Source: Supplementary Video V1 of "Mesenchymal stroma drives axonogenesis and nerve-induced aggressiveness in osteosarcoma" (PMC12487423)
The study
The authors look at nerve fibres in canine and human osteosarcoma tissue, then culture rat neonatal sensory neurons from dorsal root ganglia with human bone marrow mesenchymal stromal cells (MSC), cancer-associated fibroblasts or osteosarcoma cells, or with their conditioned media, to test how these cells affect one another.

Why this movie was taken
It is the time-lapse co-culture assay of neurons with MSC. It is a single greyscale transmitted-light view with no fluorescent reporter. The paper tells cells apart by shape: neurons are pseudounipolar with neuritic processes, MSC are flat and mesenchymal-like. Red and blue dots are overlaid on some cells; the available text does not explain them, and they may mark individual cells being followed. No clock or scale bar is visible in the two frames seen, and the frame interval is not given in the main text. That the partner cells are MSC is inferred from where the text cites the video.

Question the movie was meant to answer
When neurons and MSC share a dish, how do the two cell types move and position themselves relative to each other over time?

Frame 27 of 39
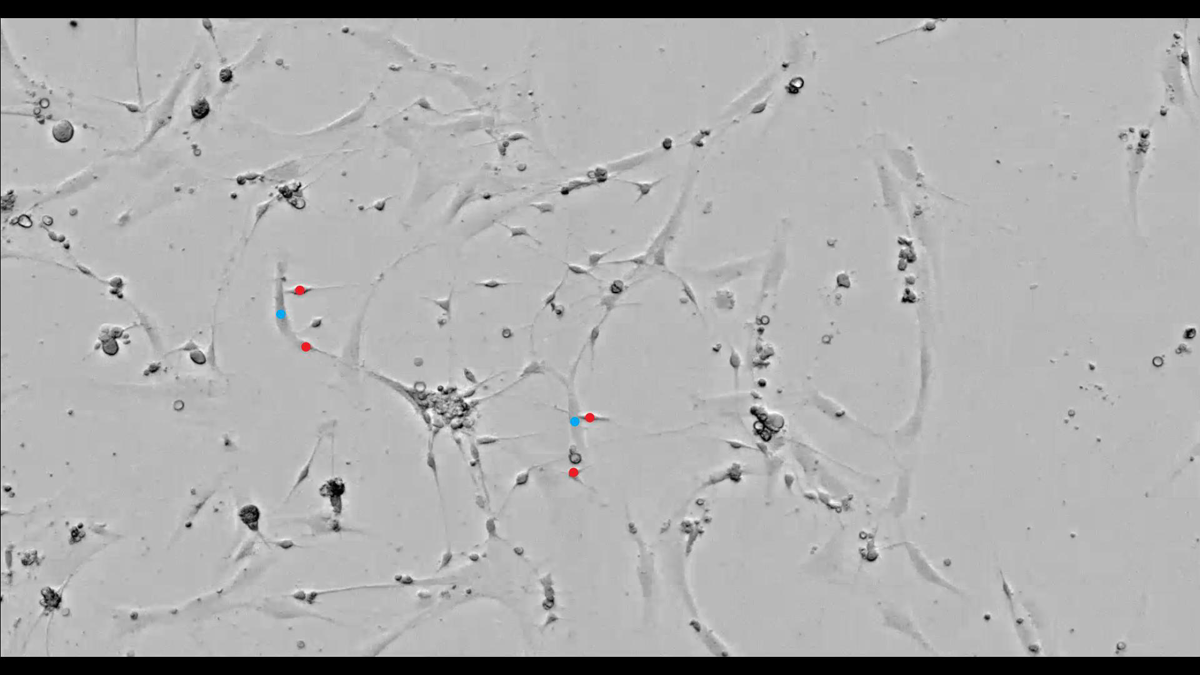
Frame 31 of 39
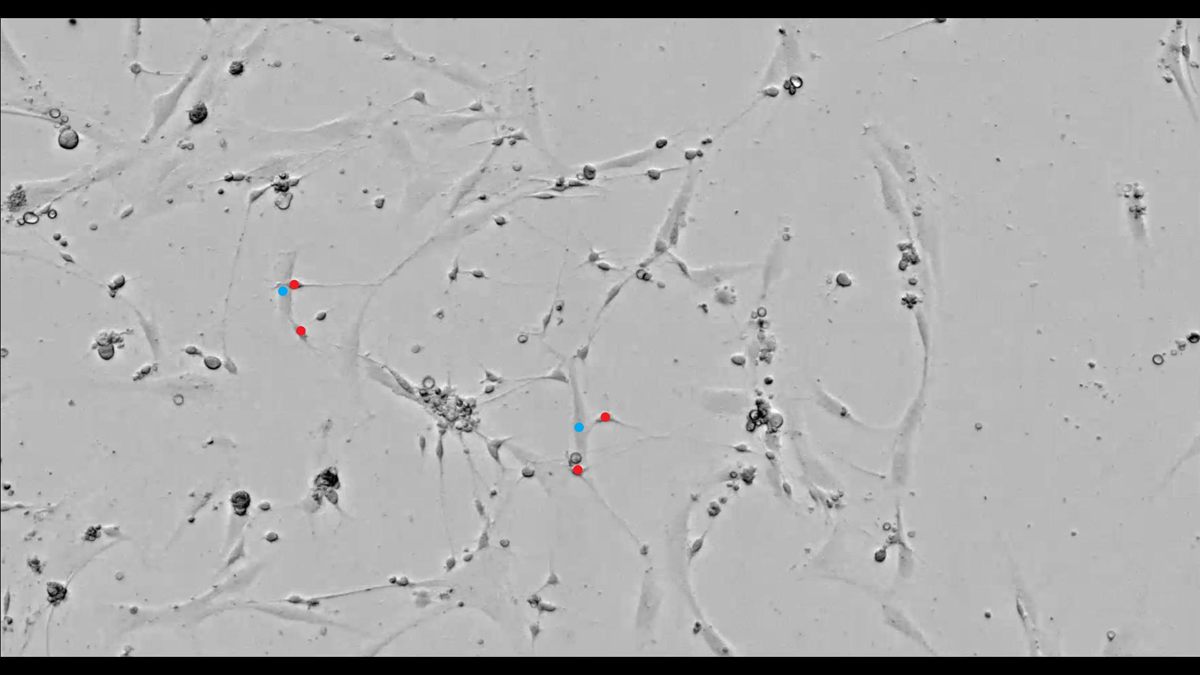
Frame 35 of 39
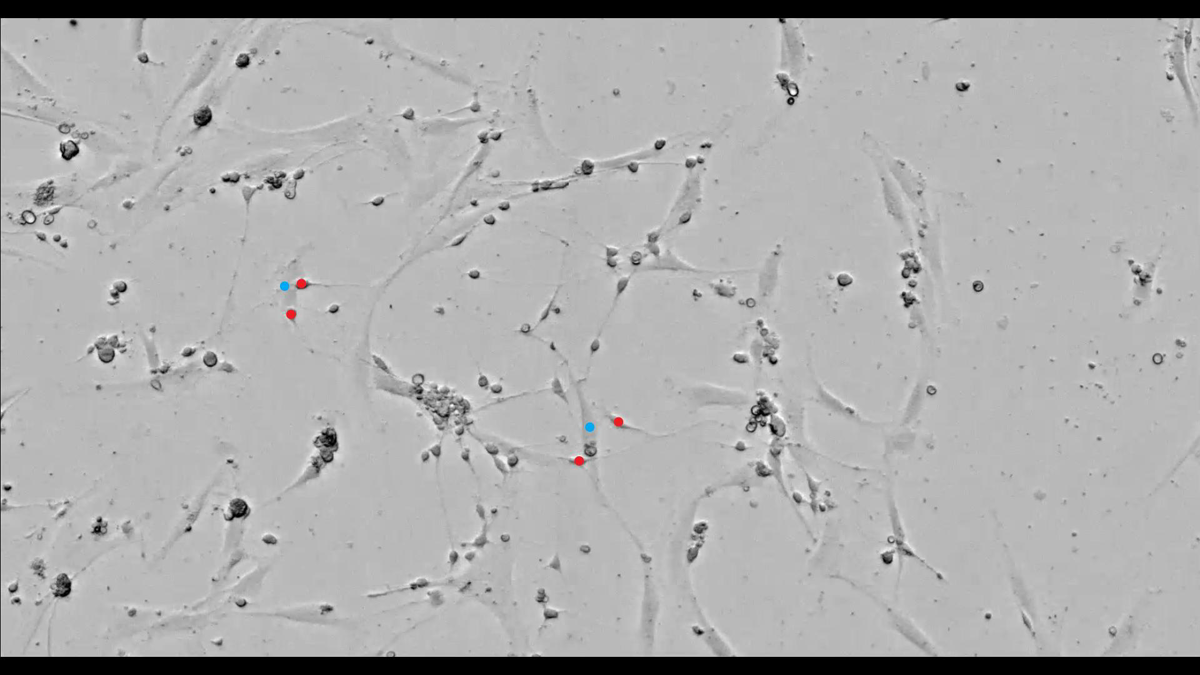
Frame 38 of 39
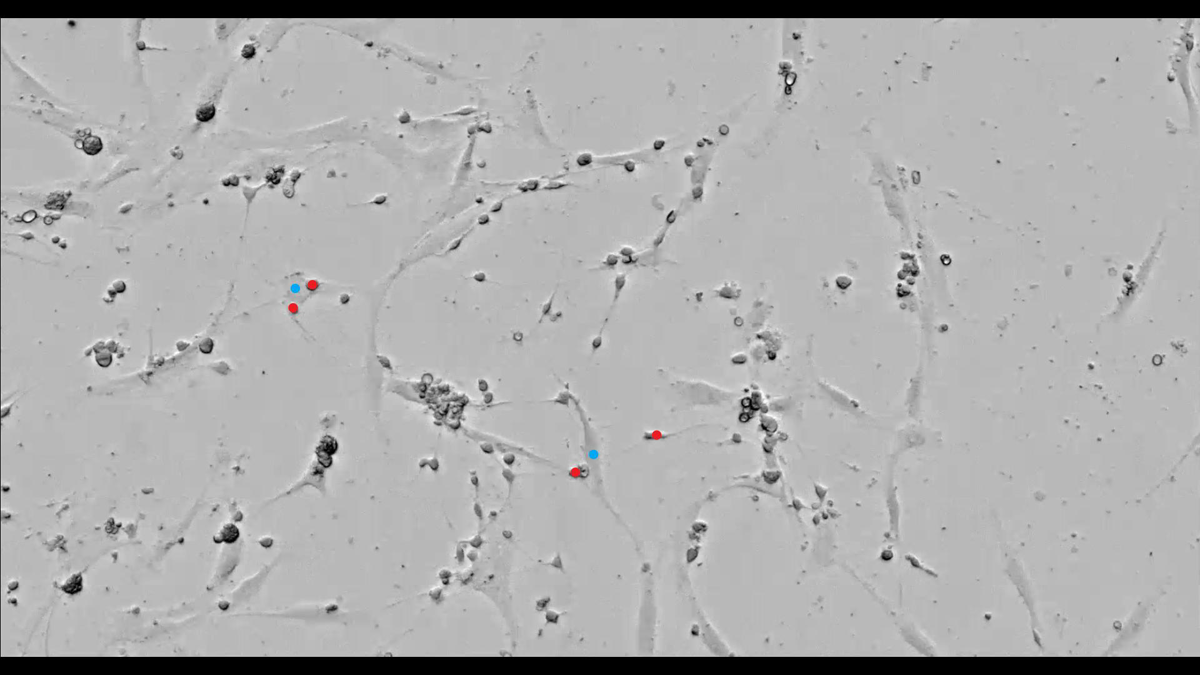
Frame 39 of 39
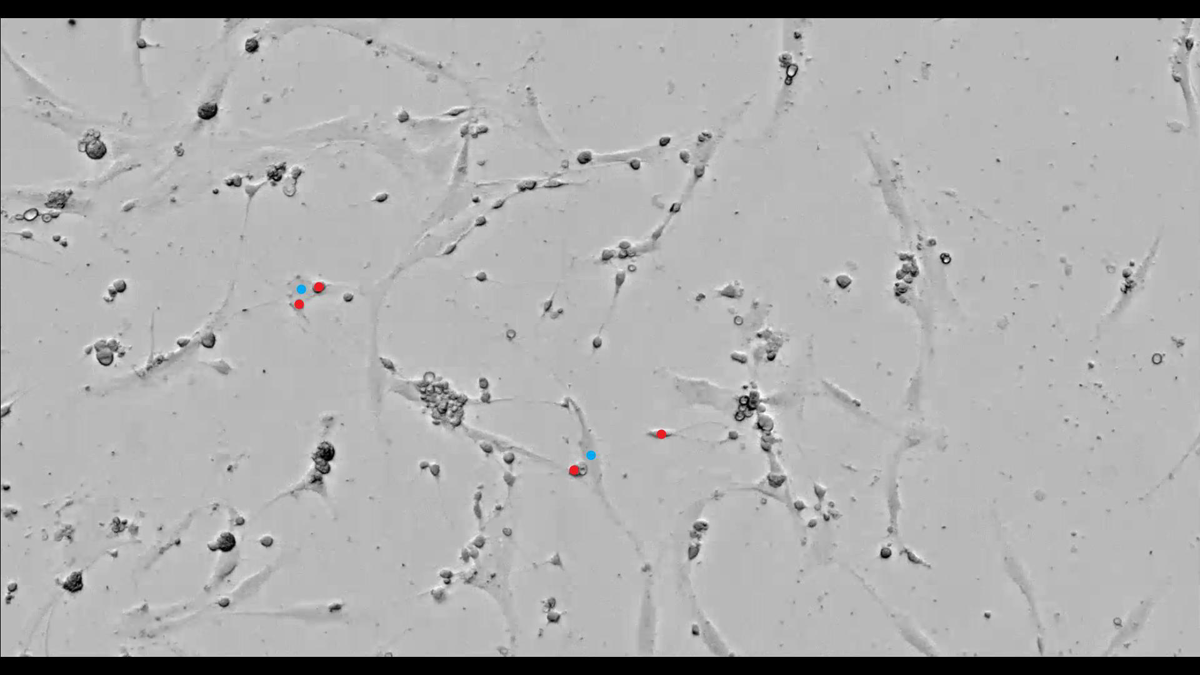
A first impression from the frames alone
Neuron-like cell springs toward the neighbouring clump when its link to the MSC disappears. Seen: the MSC slides away from the upper neuron over frames 36-37 while a fine process still joins them. At frame 38 that link is gone and the neuron has moved outward by several of its usual steps. At frame 39 both cells have almost stopped. The order is MSC step, stretched link, lost link, jump, rest. Inference: the crawling MSC loaded the link, and the break released tension held on the neuron's other side. The outward process is curved before and after, which argues against a simple taut spring, so fast gliding remains possible.

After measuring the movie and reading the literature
Small cell jumps after losing stromal cell link
In one case, a small nerve-culture cell joined by a thin strand to a larger stromal cell moved about six times its usual step along its own front process in the same frame interval in which the strand was lost, most simply explained as ordinary rear release of a crawling cell.

One event is seen, in one movie. The tests that would show a tension release (imaging in seconds, cutting the link, blocking myosin) cannot be run, and two checks within the movie went against the general claim.

What is seen: the right-hand marked stromal cell steps 13 px (frames 36 to 37), and a fine straight strand still joins it to the small bipolar cell on its right. One frame later the strand is gone apart from a short stub on the stromal side, and the small cell has moved about 30 px by its dot, 26 px by its own outline. That is the largest of 133 steps of marked neurons, about six times the median of 5.2 px. Other cells moved normally, so no frame was skipped.

The first reading needs changing in places. The cell was already moving away before the link was lost (8.6 px), and afterwards it returned to its usual pace and did not stop. Its front process straightened as the gap widened, path over chord falling from about 1.065 to 1.032 and 1.018, which fits rising tension. Yet the far part of that process stayed put and the cell body slid onto its track. This looks like a body translocating along a fixed process once its rear lets go, more than a whole cell flung by a spring.

Against a general rule: one other large stromal step (12.3 px) was followed by no jump, and stromal steps do not predict the neuron's next step (rank correlation 0.13, p = 0.65). The lower marked neuron lost sight of its long process at 36 to 37 and did not jump. Another marked cell made steps of 18 to 23 px while leaving the main clump, with no break from a stromal cell seen, so gliding alone nearly reaches this size. Cause and mechanism therefore remain untested: with about nine and a half minutes per frame, if 39 frames span the stated six hours, break and jump share one interval.

The cells are called neurons by size and shape only; they may be Schwann cells, which migrate by pulling the soma along a leading process. That is my inference.

The paper cites the video only for attraction; Fig. 4 and Supplementary Fig. S10 do not show the event. Sudden advance after rear release is known, as is tension released when touching cells part. What is left as new is a stromal strand as the rear anchor, once. I rate it a new case of a known kind, of low interest.

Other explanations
1. Fast gliding, with link loss accompanying or following it: about 35%. For: of the 5 largest marked-neuron steps (18.5 to 30.1 px), only this one goes with visible loss of an MSC strand; three (20.3, 18.5, 23.0 px) belong to one cell leaving the main clump with no such break seen; the speed rise began at 36→37; a process loss without a jump. Against: this is a single step back to baseline, and a stub was left.
2. Passive recoil of the whole cell on a taut elastic front process: about 7%. For: straightening. Against: the distal process keeps its position and curve. A string-like snap is better seen at 21→22, where the upper left marked neuron shifts 20.0 px and its curved processes become straight; that is 1 case, cause also untested.
3. Annotation or timing artefact: about 3%. Against: soma edges move, median motion normal.
Identity caveat, not decided: these small bipolar gliding cells may be Schwann cells. For: shape and fast soma travel, as in cultured Schwann cells; the paper names neurons by size and shape only; no glial marker or antimitotic step in the passages read.

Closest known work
Nearest opened: PMC6414652 (passages read), slingshot migration. Same: contractile load, rear adhesion failure, sudden forward translocation; it also cites Chen's chick fibroblasts on glass, elastic recoil of the cell body on rear detachment. Differs: mesenchymal cells in deformable fibres, rear held by matrix. Left as new: only that the rear anchor here is a strand to an MSC, in 1 event.
- PMC3522601 (passages read): bipolar Schwann cells translocate the soma, pulled by the leading process with polarised myosin II; lowering myosin II at the rear collapses the trailing process and speeds the soma. Same geometry, possibly the same cell type; no other cell holds the rear.
- PMC5988567 and PMC4398973 (passages read): tension builds across a contact and is released as cells part, with lamellar recoil in the second. Differs: like cells colliding.
- PMC11790904 (passages read): saltatory soma translocation triggered through membrane tension in olfactory interneurons. Rear not tethered.
- PMC6589087 (not opened, abstract): heterotypic contact inhibition, epithelial with mesenchymal cells.
No paper on a neuron or Schwann cell jumping after losing an MSC link was found.

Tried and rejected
- MSC motion as predictor of the next neuron step: no lagged correlation, 1 of 2 large MSC steps followed by a jump.
- Process loss as sufficient cause: 1 of 2 losses in this pair went with a jump. The line measurement for the lower process is clear at frames 32-36 (-2.5 to -3.2 against controls of -0.1 to -1.1), but at 37 it is -1.9 with controls of -1.1 to -3.3, so the loss at 37 rests mainly on sight; at 38 the line reads -2.4 because a detached-looking strand is still there near x 620 to 645.
- Automatic linking of all small cells as a null for 30 px steps: 110 of 3982 links reached 29 px, but those inspected were mostly mislinks or debris, so this is not used as a rate. The stricter detector did find the target event.
- Another release at 36→37 higher in the field: an MSC loses a long tail and neighbours rearrange; no equal jump established.
- A soma emerging near (890,530), frames 34-36: step not measurable.
- Dropped frame or stage shift: rejected.

